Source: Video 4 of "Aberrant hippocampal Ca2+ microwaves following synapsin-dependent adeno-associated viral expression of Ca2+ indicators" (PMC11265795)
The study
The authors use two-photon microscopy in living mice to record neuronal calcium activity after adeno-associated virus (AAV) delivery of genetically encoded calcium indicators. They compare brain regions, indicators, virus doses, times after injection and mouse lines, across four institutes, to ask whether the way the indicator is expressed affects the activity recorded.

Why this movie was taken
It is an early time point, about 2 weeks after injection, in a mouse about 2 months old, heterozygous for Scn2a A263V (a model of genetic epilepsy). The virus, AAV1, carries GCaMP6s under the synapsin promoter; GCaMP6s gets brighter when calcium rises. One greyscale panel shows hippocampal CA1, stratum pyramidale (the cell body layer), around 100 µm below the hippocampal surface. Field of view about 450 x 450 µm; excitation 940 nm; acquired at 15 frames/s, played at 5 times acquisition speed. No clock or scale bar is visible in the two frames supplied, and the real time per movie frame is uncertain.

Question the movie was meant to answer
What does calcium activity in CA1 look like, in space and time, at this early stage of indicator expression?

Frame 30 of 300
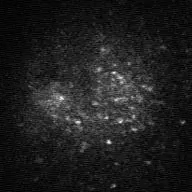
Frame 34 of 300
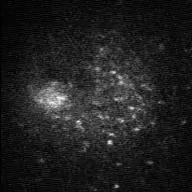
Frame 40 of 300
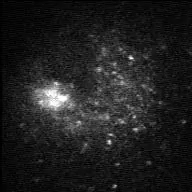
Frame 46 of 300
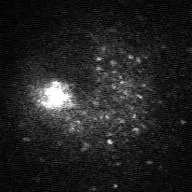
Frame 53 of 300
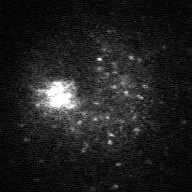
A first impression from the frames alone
Successive foci may circulate around the dim central tissue, with a partial second lap. The notes treat the foci as independent, but every focus borders the same dim tissue and they appear in rotational order. The first domain (30-68) hands activity to the lower tissue (68-108). A soma on the lower inner side lights next (129-137), then the second focus forms on the opposite side (about 197-231), then the third above the first domain (231-265), drifting down toward where the first began. As the third fades, a lower patch appears (274), then the lower inner site saturates (298). Both travelling events move in the same rotational sense. Re-entry around poorly excitable tissue or a vessel is a known motif in excitable media; here it is a guess. Gaps between sites are unlabelled or quiet, only about one and a half turns are seen, and a few sites can fall in rotational order by chance. The dim tissue may only be sparsely labelled or shadowed.

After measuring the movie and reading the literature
Calcium patches do not circle the dim pocket
Bright calcium patches in this mouse hippocampus movie are separate events rather than one wave circling a dim pocket, although in one later movie, probably of the same mouse, a single wave does bend most of the way around a similar dim pocket.

The first reader proposed that foci in this early CA1 recording circulate around dim tissue and start a second lap. The tests for that came out against it. There is no advancing front between the first domain and the second focus: weak activity lingers in many sectors at once until about frame 155, and frames 156-185 are nearly silent. The first site is not reactivated at the end. The soma said to relay activity is one of 14 that brighten then. The second focus lies in a surge of 34 spots across the field, most reaching half-height within about twelve frames.

The apparent rotation is weak evidence. Four sites in sequence look like at least 270 degrees of one-way turning in 53.5% of random draws. Both moving domains (2 of 2) go counter-clockwise, but so they would about 82% of nearby centres. Some measurements favour the reader: both motions are almost exactly tangential to the pocket, matched by only 5.6% of random centres, and within the surge onset correlates with angle (rho 0.57). These do not bridge the silent interval. I conclude that these are separate microwaves, a cell burst and a late focus, in tissue labelled as a C around a dim pocket.

One other movie keeps part of the idea. In Video 2, probably the same mouse at seven weeks by my reading of misnumbered captions, a single unbroken domain turns 229 degrees around a dim pocket, whatever nearby centre is assumed. This also shows that the method can detect turning. It is one wave. Most others are straighter: none of six tracks in Video 1 and none of three in Video 6 turns more than 84 degrees. Video 5 looked like a clockwise loop returning to its start, but its three arcs are nearly straight, break at the frame edge, and each turns the opposite way, so separate waves fit better. Whether the pocket steers the Video 2 wave is untested; it is dimmer but not inactive, and the two fields cannot be matched cell by cell.

The paper reports the waves, their size, speed and this early case, and is silent on turning. Figure 1d shows repeated passages, some in reverse order; Figure 2 and the author-response image do not address paths. Depolarizations circling injured tissue are known in cortex. I found no report of a hippocampal microwave bending like that in Video 2.

The deciding test is long raw recordings of the Video 2 field at several depths, with structural and vessel labels: is the path repeated, does the wave ever return, and is the pocket inexcitable or only unlabelled?

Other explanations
1. Re-entry around the pocket in Video 4 (first reader). For: site order, shared sense, tangential motion, angle-onset correlation in the second event, and Video 2 visiting first domain, lower front, fourth and second sites in order (frames 61, 95, 146, 186) and ending above the pocket. Against: checks as above. About 5%.
2. Independent foci in chance order, no guidance by tissue. For: 10/24, 53.5%, 82%. Against: Video 2, tangential fit (5.6%). About 45%; a version of the best explanation.
3. Waves leave the plane or pass through unlabelled tissue and re-emerge. Cannot be tested in one plane. About 8%.
4. Drift, splice or saturation. Against: drift below 1 px, no repeated frames; saturation at most about 0.9% of pixels, in the first domain. About 2%.
5. Spreading depolarization: the paper argues against it (no concentric expansion, no post-wave depression). Not tested here.

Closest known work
PMC11265795 (source, opened): the same waves, without any account of turning.
PMC7393358 (opened): nearest for the idea. It cites circling, spiral and reverberating depolarizations in gyrencephalic brain and depolarizations circling an ischaemic core in rodents; it saw no re-entering or spiralling waves itself. Same: waves turning around poorly excitable tissue. Differs: cortex, depolarization, larger scale.
PMC5784157 (opened): slow neural calcium wave in epileptic hippocampus in vitro, about 0.01 m/s, far faster; spirals mentioned only for heart.
PMC10039524 (listing seen, not opened): spiral waves in disinhibited cortex.
Left as new: one hippocampal microwave (Video 2) bending around a dim pocket. Eight title-and-abstract searches found no report of this, which is limited evidence.

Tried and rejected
Rotational site order: not rarer than chance. Shared sense: 82% of random centres agree. Soma at 129-137 as a link: 14 similar spots. Second lap: none. Same field in Videos 2 and 4: inconclusive. Video 5 as a re-entrant loop: weakened by arc headings; I gave it more weight before that test. The earlier phrase silent gap at 136-180 was too strong and is narrowed to 156-185. Not possible: phase-singularity map in Video 4 (too many silent sectors), longer raw recordings, other depths, vessel label.

